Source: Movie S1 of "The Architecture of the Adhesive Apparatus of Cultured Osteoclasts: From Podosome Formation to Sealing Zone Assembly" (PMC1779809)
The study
Osteoclasts are large, multinucleated bone-degrading cells. They attach through podosomes (small dot-like, actin-rich adhesions) and through sealing zones (ring-like adhesions that delimit the site of resorption). The authors combine fluorescence microscopy with high-resolution scanning electron microscopy to examine how these structures are built on glass, EM grids and bone.

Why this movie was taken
It is the live-cell part of the description of sealing zones on bone, complementing images of fixed samples. Mouse RAW 264.7 cells stably expressing GFP-actin were induced to become osteoclasts with RANK-L and M-CSF, then plated on slices of cattle femur. No other treatment is mentioned. Single greyscale panel; brightness reports GFP-actin. The caption identifies the filmed structure as the sealing zone of a resorbing osteoclast. The methods describe wide-field fluorescence with a 60x or 100x objective. One frame per minute for about 3.5 h (219 frames in the file). A scale bar is drawn but its length is not stated; no clock is printed.

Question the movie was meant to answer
How does the actin of sealing zones in a living osteoclast on bone behave over minutes to hours, and does its arrangement stay the same or change?

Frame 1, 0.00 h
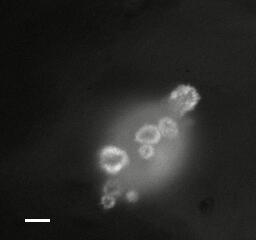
This osteoclast, a giant cell made by fusion of RAW 264.7 precursors, is gripping bone at several sites at once instead of through one peripheral belt. In other work, each podosome has an F-actin core that turns over within minutes, surrounded by a looser actin cloud and integrin αvβ3 with its adaptors. On bone, podosome-like units pack into a sealing zone, a gasket around the ruffled border, where protons and cathepsin K are secreted to dissolve mineral and digest collagen. The movie asks whether that gasket holds its arrangement while its actin turns over.

GFP-actin here marks about eight separate structures, probably all in one cell, since most lie beneath or beside a single diffuse glow of out-of-focus actin from the thick cell body. Two rings have clear, actin-poor centres, and the one at the cell's flank is brightest and broadest, suggesting the densest actin. Smaller rings abut the central one, while a granular patch at one end and a compact spot at the other have little or no open centre. These could be young, collapsing or tilted rings on uneven bone; one frame cannot say. Nor does actin alone show which rings are resorbing.

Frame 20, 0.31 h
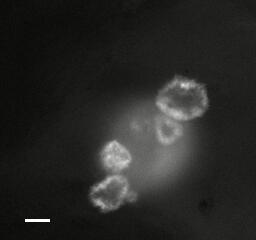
The osteoclast is repeatedly rebuilding its actin adhesions, with different sites out of step. The granular patch at one end was a young ring rather than a tilted one: it loses its central actin within about 3 minutes, then widens, with dents, to nearly twice its starting width. At the opposite end, one small ring fades as its neighbour expands over the same area; fusion or replacement would both fit.

Beneath the cell body, sites cycle instead. The central ring is nearly gone by 0.05 h, returns as a disc by 0.16 h, collapses again at 0.19 h, is a ring by 0.26 h, and has almost vanished now, so it collapses every seven minutes or so. The flank ring fills, reopens, fades to a patch at 0.18 h, re-forms a minute later and fills again. The ring beside the large end ring runs a similar cycle. Sites mostly fill inward over several minutes, then lose about half to four-fifths of their actin in one or two. Neighbours stay sharp meanwhile, so focus drift is unlikely.

In other work, rings expand by adding podosomes outside and losing them inside (PMC3230604). The inward filling here suggests that before collapse, assembly probably overtakes loss at the inner edge. Rings this short-lived may not hold a lasting acid seal, though actin cannot show that.

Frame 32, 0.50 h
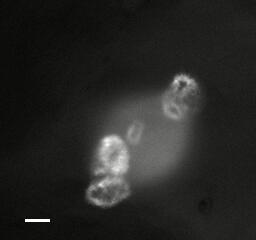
The osteoclast keeps its attachment territories but repeatedly dismantles and rebuilds the rings within them, in a cycle of roughly ten minutes. The flank disc shrinks to a spot by 0.34 h, returns as a thin ring at 0.37 h, widens until about 0.43 h, then thickens inward until its centre is nearly closed. The central site follows the same course out of phase: a faint spot, an expanding ring, one-sided collapse to a clump by 0.48 h, and by 0.50 h a faint oval ring that starts the next cycle.

Growth stays roughly circular, whereas breakdown is often lopsided. The ring beside the large end ring opens into an arc at 0.40 h and is gone by 0.43 h. The end ring itself narrows, sheds scattered puncta along its outer side, probably separating podosome-like units, and then splits into two small linked loops.

Expansion therefore fits assembly at the outer edge, but collapse probably needs outer units to disassemble faster than they are replaced. Abutting rings often shrink as a neighbour grows, perhaps competing for membrane or actin regulators, though the timing alone cannot establish this.

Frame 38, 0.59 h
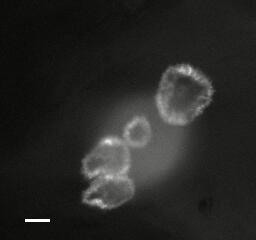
The osteoclast opens all its main attachment sites into rings within about six minutes, merging two of them and rebuilding others almost in place. At the large end, the split noted at 0.50 h proves temporary: the two loops lose the actin between them and join as a C by 0.51 h. The gap closes by 0.53 h, and the single ring then widens well beyond its starting size. Its fringed outer margin probably reflects podosome units being added outward while those facing the cleared centre disassemble.

The flank site shows a different renewal. Its dense actin breaks into clumps and largely fades by 0.53 h, yet a thin, lobed ring stands there by 0.55 h without first shrinking to a spot. Perhaps integrins or adaptors persist and guide reassembly. The central ring fills, then leaves a one-sided remnant beside a faint new ring at 0.56 h, so its cycle here is nearer five minutes than ten.

The flank and central rings grow until they touch, which weakens the idea of simple competition between neighbours.

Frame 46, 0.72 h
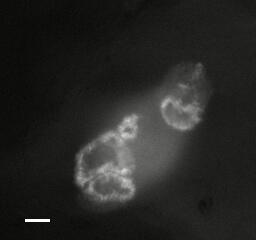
The osteoclast switches from expanding its rings to dismantling them, and loss is the faster phase. The large end ring rounds up until 0.64 h, dents toward the cell body by 0.66 h, then pinches from both sides. By 0.71 h its distal part has broken down to a clump, which nearly vanishes a minute later, while the proximal part persists as a smaller loop. That loop's new wall crosses the formerly cleared interior, so inward-folding walls may have met, or new podosome units formed there. Diffuse actin still fills the vacated area, suggesting that adhesion was lost without immediate retraction of the cell edge.

The small ring grows until 0.67 h, then opens on one side and shrinks to a clump by 0.72 h, supporting lopsided collapse.

At the opposite end, two rings press into a shared border rather than fully fusing. The outer one then shrinks as its neighbour extends around one side. Territory can thus pass between adjoining rings, possibly by local differences in assembly and disassembly.

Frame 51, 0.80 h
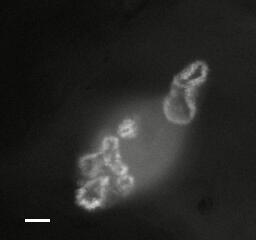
The osteoclast rebuilds adhesion at one end while subdividing it at the other, so total actin structure is redistributed rather than simply lost. At the end that broke down by 0.72 h, the surviving proximal loop nearly disappears by 0.75 h. Meanwhile two distal remnants brighten into compact spots by 0.74 to 0.75 h and open into small rings by 0.79 h, when a thin ring also stands again at the proximal site. A minute later the distal pair has become one elongated ring joined to the proximal loop. Residual podosome units probably seed this regrowth, and adjoining walls probably disassemble where rings meet.

At the opposite end, the larger ring narrows, breaks into clumps by 0.77 h and gives way to several small loops. Its neighbour widens until 0.77 h, thickens, then is replaced within about two minutes by a medium ring and a tiny one, fitting fission or rapid local reassembly. The small ring between the ends reopens, then refills. Sealing zones here therefore seem able to fuse and divide, although one-minute sampling cannot follow individual units.

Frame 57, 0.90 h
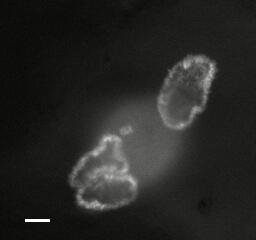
The osteoclast consolidates its scattered adhesions, fusing about seven loops into three large rings within six minutes by removing the walls between neighbours. At the large end, the cross-wall between the distal and proximal loops thins by 0.82 h and is largely gone by 0.83 h. Scattered actin lingers inside while the outer wall stays continuous and bulges outward, apart from a dent on one flank from 0.88 h. Podosome units in the shared wall therefore disassemble without breaching the perimeter, perhaps because they come to lie inside the enlarged ring.

At the opposite end, the two lower loops merge by 0.83 h. A side ring nearly vanishes at 0.82 h, regrows, and joins the upper ring by 0.87 h. Yet the resulting upper and lower rings keep a broad shared border through 0.90 h, so contact alone does not trigger fusion. The isolated small ring opens widest at 0.83 h, then shrinks to a faint spot. Fusion could enlarge the enclosed bone surface, although GFP-actin does not report resorption.

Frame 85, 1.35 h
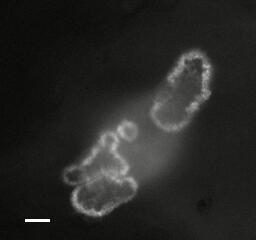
The osteoclast now keeps three large sealing zones for about 27 minutes, remodelling their edges rather than wholly dismantling them. In the large end ring, the distal wall stays dense and nearly in place while the proximal wall moves back and forth: it is withdrawn and thick at 0.98 h, re-extended by 1.04 h, straighter at 1.20 h, then bulging and dim at 1.27 h. The flank facing the cell body thins at 1.12 h and folds into a waist by 1.17 h, but is smooth again by 1.20 h. By 1.35 h the same flank has nearly lost its actin, so persistence does not guarantee an unbroken seal. Podosome units probably spread thinly where the wall advances and crowd where it withdraws.

The smaller parts keep a beat of about seven minutes. At the opposite end, the upper ring's side lobe extends at 1.06, 1.16 and 1.28 h and is largely lost at 0.98, 1.09, 1.20 and 1.33 h, while its shared border with the lower ring holds. By 1.35 h this lobe and the upper tip are closed off as small loops, fitting budding by new cross-walls. The isolated small ring shrinks or vanishes at 1.03, 1.16 and 1.27 h and returns at one site, suggesting a lasting local cue.

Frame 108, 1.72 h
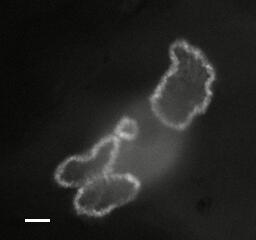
The osteoclast sheds the weakened part of its largest sealing zone, reseals the rest, then regrows over the abandoned area. The flank gap seen at 1.35 h precedes a split: by 1.41 h the proximal part is a small, dim loop, by 1.43 h only a trace is left, and by 1.46 h a new wall has closed the distal part. That wall then advances back toward the cell body over about 15 minutes, far slower than the loss, with a thin spot where it meets the older, beaded flank until about 1.65 h. Podosome units there are probably newly assembled and sparser. By 1.72 h the ring also sends a lobe distally, so its far wall is no longer fixed.

At the opposite end, the upper ring had reabsorbed both small loops by 1.36 h, so that budding was reversed within about a minute. The lower ring dents at 1.54 and 1.65 h but recovers each time. By 1.72 h the upper ring has withdrawn beside the cell body and broadened outward, shortening their shared border without fusion.

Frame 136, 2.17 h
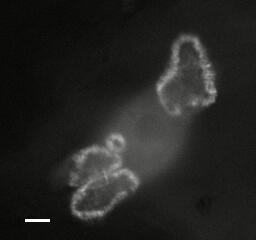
The osteoclast repairs breaks in its sealing zones, but its large end ring also casts off a corner whose site makes a brief new ring. One flank of the end ring gapes at 1.80 h and is closed a minute later without shedding a loop, so a breach need not commit a ring to splitting. The proximal wall then folds inward, and the corner left beside the cell body is breached at 1.88 h and gone by 1.91 h. There a faint spot at 1.94 h opens into a small ring by 1.97 h, touches the end ring and fades by 2.02 h without visibly fusing; residual podosome units probably seeded it. The wall folds in again, the end ring is compact from 2.09 to 2.14 h after losing its distal lobe, and by 2.17 h the lobe is back but the proximal wall has a gap.

At the opposite end, the lower ring closes a gap by 1.89 h, reopens it by 1.96 h and closes it a minute later. The upper ring's outer end frays at 1.97, 2.09 and 2.17 h, re-extending between times over diffuse actin, probably cytoplasm not yet retracted.

The small ring is undetectable at 1.86 h, returns, shrinks to a spot by 1.99 h, and by 2.02 h sits about one ring-width away, so the lasting local cue suggested at 1.35 h is less fixed than I proposed.

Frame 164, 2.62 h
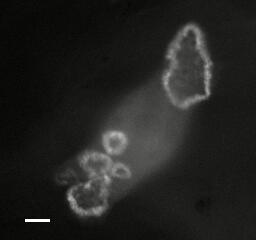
The osteoclast holds its three large sealing zones by moving their walls back and forth, then breaks up the two opposite-end rings within about five minutes. By 2.20 h the large end ring has sealed its gap, and by 2.25 h the upper ring has re-advanced over its vacated tip, supporting the idea that cytoplasm remained there. That tip then withdraws at 2.31 and 2.47 h and returns at 2.34 and 2.54 h. The end ring's proximal wall folds inward from 2.31 h, its corner beside the cell body breaks down at 2.36 h, and a smooth wall stands farther out by 2.39 h.

Between 2.54 and 2.62 h the upper ring contracts, leaving faint, ragged actin at its tip, probably podosome units disassembling. The lower ring becomes a compact ring and a small loop nearer the cell body, fitting division or local reassembly.

The small ring, now staying at its new site, keeps cycling: wide at 2.34 h, a spot at 2.39 h, a ring at 2.46 h, nearly gone at 2.49 h, a ring again by 2.54 h, filled at 2.58 h and widest at 2.62 h. Most of these cycles run while its neighbours are intact, so it does not need actin released by their collapse, although its last widening coincides with that collapse.

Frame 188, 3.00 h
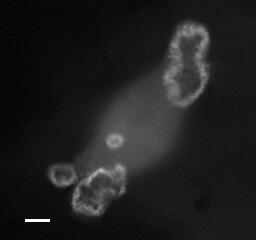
The osteoclast reverses the breakup of its opposite-end rings within about four minutes, then breaks them up again. At 2.63 h the upper ring's contracted part falls to debris while a new oval ring opens over its ragged tip; a small ring appears between them at 2.65 h, and the two join by 2.68 h. The small loop also enlarges and fuses with the lower ring, so the division at 2.62 h was temporary. Territory is thus regained by new rings that fuse, not only by an advancing wall.

The upper ring contracts by 2.75 h and is replaced by two separate rings by 2.81 h. Each then cycles in about six minutes, roughly half a cycle apart: the outer one fades at 2.84 and 2.94 h, the inner one at 2.91 and 3.00 h. Each site therefore probably assembles and breaks down locally, yet they may influence each other.

The lower ring's proximal part breaks off by 2.79 h, leaving a faint actin spot, and the ring extends back over it by 2.84 h; it turns ragged at 2.92 h, recovers by 2.95 h and is ragged again at 3.00 h. Residual podosome units may guide each return. The large end ring repeatedly recovers from inward folding, but now has thick walls and a waist, perhaps an early stage of pinching.

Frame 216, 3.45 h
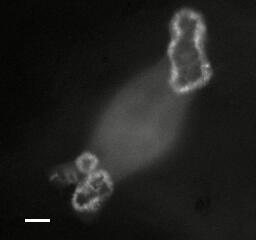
The osteoclast is still remodelling, keeping most attachment territories but no fixed actin arrangement. The large end ring did not complete the pinching I suggested at 3.00 h: its waist opens by 3.15 h, returns so tightly at 3.39 h that the walls almost meet, and reopens by 3.42 h. Its distal tip frays at 3.31 h, then re-extends, while the proximal wall retreats. The ring therefore shifts away from the cell body, probably through distal assembly and proximal disassembly of podosome units rather than sliding.

At the opposite end, the lower ring's proximal part is a separate small loop by 3.02 h and is reclaimed by 3.10 h. It withdraws after 3.23 h, extends again from 3.32 to 3.36 h, then withdraws once more, leaving a faint remnant and finally internal actin strands. The outer and inner rings keep alternating, each with a cycle of about six minutes: the outer is weakest near 3.08, 3.17 and 3.28 h, the inner near 3.13, 3.24, 3.32 and 3.40 h, and by 3.45 h the outer has collapsed to ragged actin while the inner is strong. Such steady alternation hints at coupling, though timing cannot show it. The small ring flickers with a similar period, then is undetectable from 3.37 h, perhaps only between cycles.

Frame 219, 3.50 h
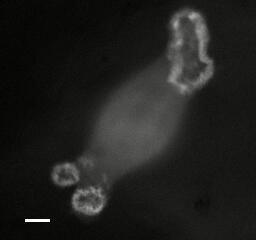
The osteoclast swaps its inner ring for an outer one and sheds the proximal half of its lower ring, all within three minutes. A small open ring appears by 3.47 h among the outer site's ragged actin and widens through 3.50 h. It starts while the inner ring is still intact; that ring fills to a disc by 3.48 h and nearly vanishes by 3.50 h. The alternation I described therefore continues, but actin released by the inner ring cannot have triggered the outer one. Residual podosome units, in cytoplasm that had not retracted, probably seeded it.

The lower ring's proximal half breaks into a faint loop by 3.48 h and then a trace, while its distal half closes as a compact ring. The internal strands seen at 3.45 h probably foreshadowed this new wall. The large end ring stays closed, with one flank broadening and the other notched, so remodelling remains local. The small ring under the cell body has now been missing for longer than its recent cycle of about six minutes, so that site may have been abandoned.

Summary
The osteoclast grips bone through several sealing zones at once and keeps rebuilding them. Other work describes these zones as packed podosomes, with rings expanding by adding podosomes outside and losing them inside (PMC3230604). Here, GFP-actin shows spots opening into rings that expand, deform, fuse, split or collapse, probably through local differences between podosome assembly and disassembly.

About eight separate structures at 0.00 h cycled out of phase through 0.50 h, typically filling over several minutes and losing most of their actin in one or two. By 0.59 h four rings were open. Further collapse and regrowth followed, then fusion left three large rings by 0.90 h. These lasted until 1.35 h by moving their walls. The large end ring then shed its proximal part by 1.43 h and regrew over that area by 1.72 h. Later it repaired gaps and folds while shifting outward. The opposite-end rings repeatedly divided and re-formed after 2.54 h. Small rings and ring tips went on cycling, roughly every five to nine minutes, almost to the end. At 3.50 h one long ring held one end of an elongated cell and two small rings held the other.

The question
The movie clearly answers that the arrangement changes. Sealing-zone actin is remodelled within minutes, and ring number, size, shape and position change over hours. Cycling through 0.50 h, fusion from 0.80 to 0.90 h, shedding and regrowth from 1.35 to 1.72 h, and reversible breakup from 2.54 to 3.00 h show this best; 0.00, 0.59, 1.35, 2.62 and 3.50 h show the net change. Some continuity remains: the large end ring persists from 0.90 h despite partial loss, and many sites are rebuilt almost in place. The movie only partly answers how. One-minute sampling cannot follow podosome units or measure actin exchange, GFP-actin does not report sealing or resorption, and only one cell is shown.

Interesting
1. Small rings and tips behave like relaxation oscillators: slow filling, abrupt collapse, then regrowth near the same place, with the two neighbouring opposite-end rings alternating after 2.81 h. Large rings show it only at their edges, and the end ring survives from 0.90 h. In human osteoclasts on bone, podosome cores also fluctuate in step with near neighbours, over about 100 seconds (PMC9255968); these whole-ring cycles are slower. I am confident of the rhythm in this cell, not its cause. Faster imaging of actin with integrin β3 and myosin IIA, and mild myosin inhibition, would test whether tension triggers collapse.

2. Touching rings sometimes fuse (0.80 to 0.90 h) but can keep a shared border (0.90 to 1.35 h and beyond). On patterned glass, fusion needs continuous adhesive ground (PMC3230604), so a bone feature might block it; a short actin streak across that border stays put from about 1.75 to 2.55 h. A local signal such as Src or Rho is another guess. Imaging the bone relief under such borders could separate these.

3. Adhesions leave the middle of the cell as its body lengthens about 1.7-fold, and both ends hold rings at 3.50 h. Opposing end rings may stretch the cell or prepare it to move. The redistribution is clear; tension is speculative. Laser cutting between the ends, or releasing one ring, would test it, with pit imaging to relate movement to resorption.

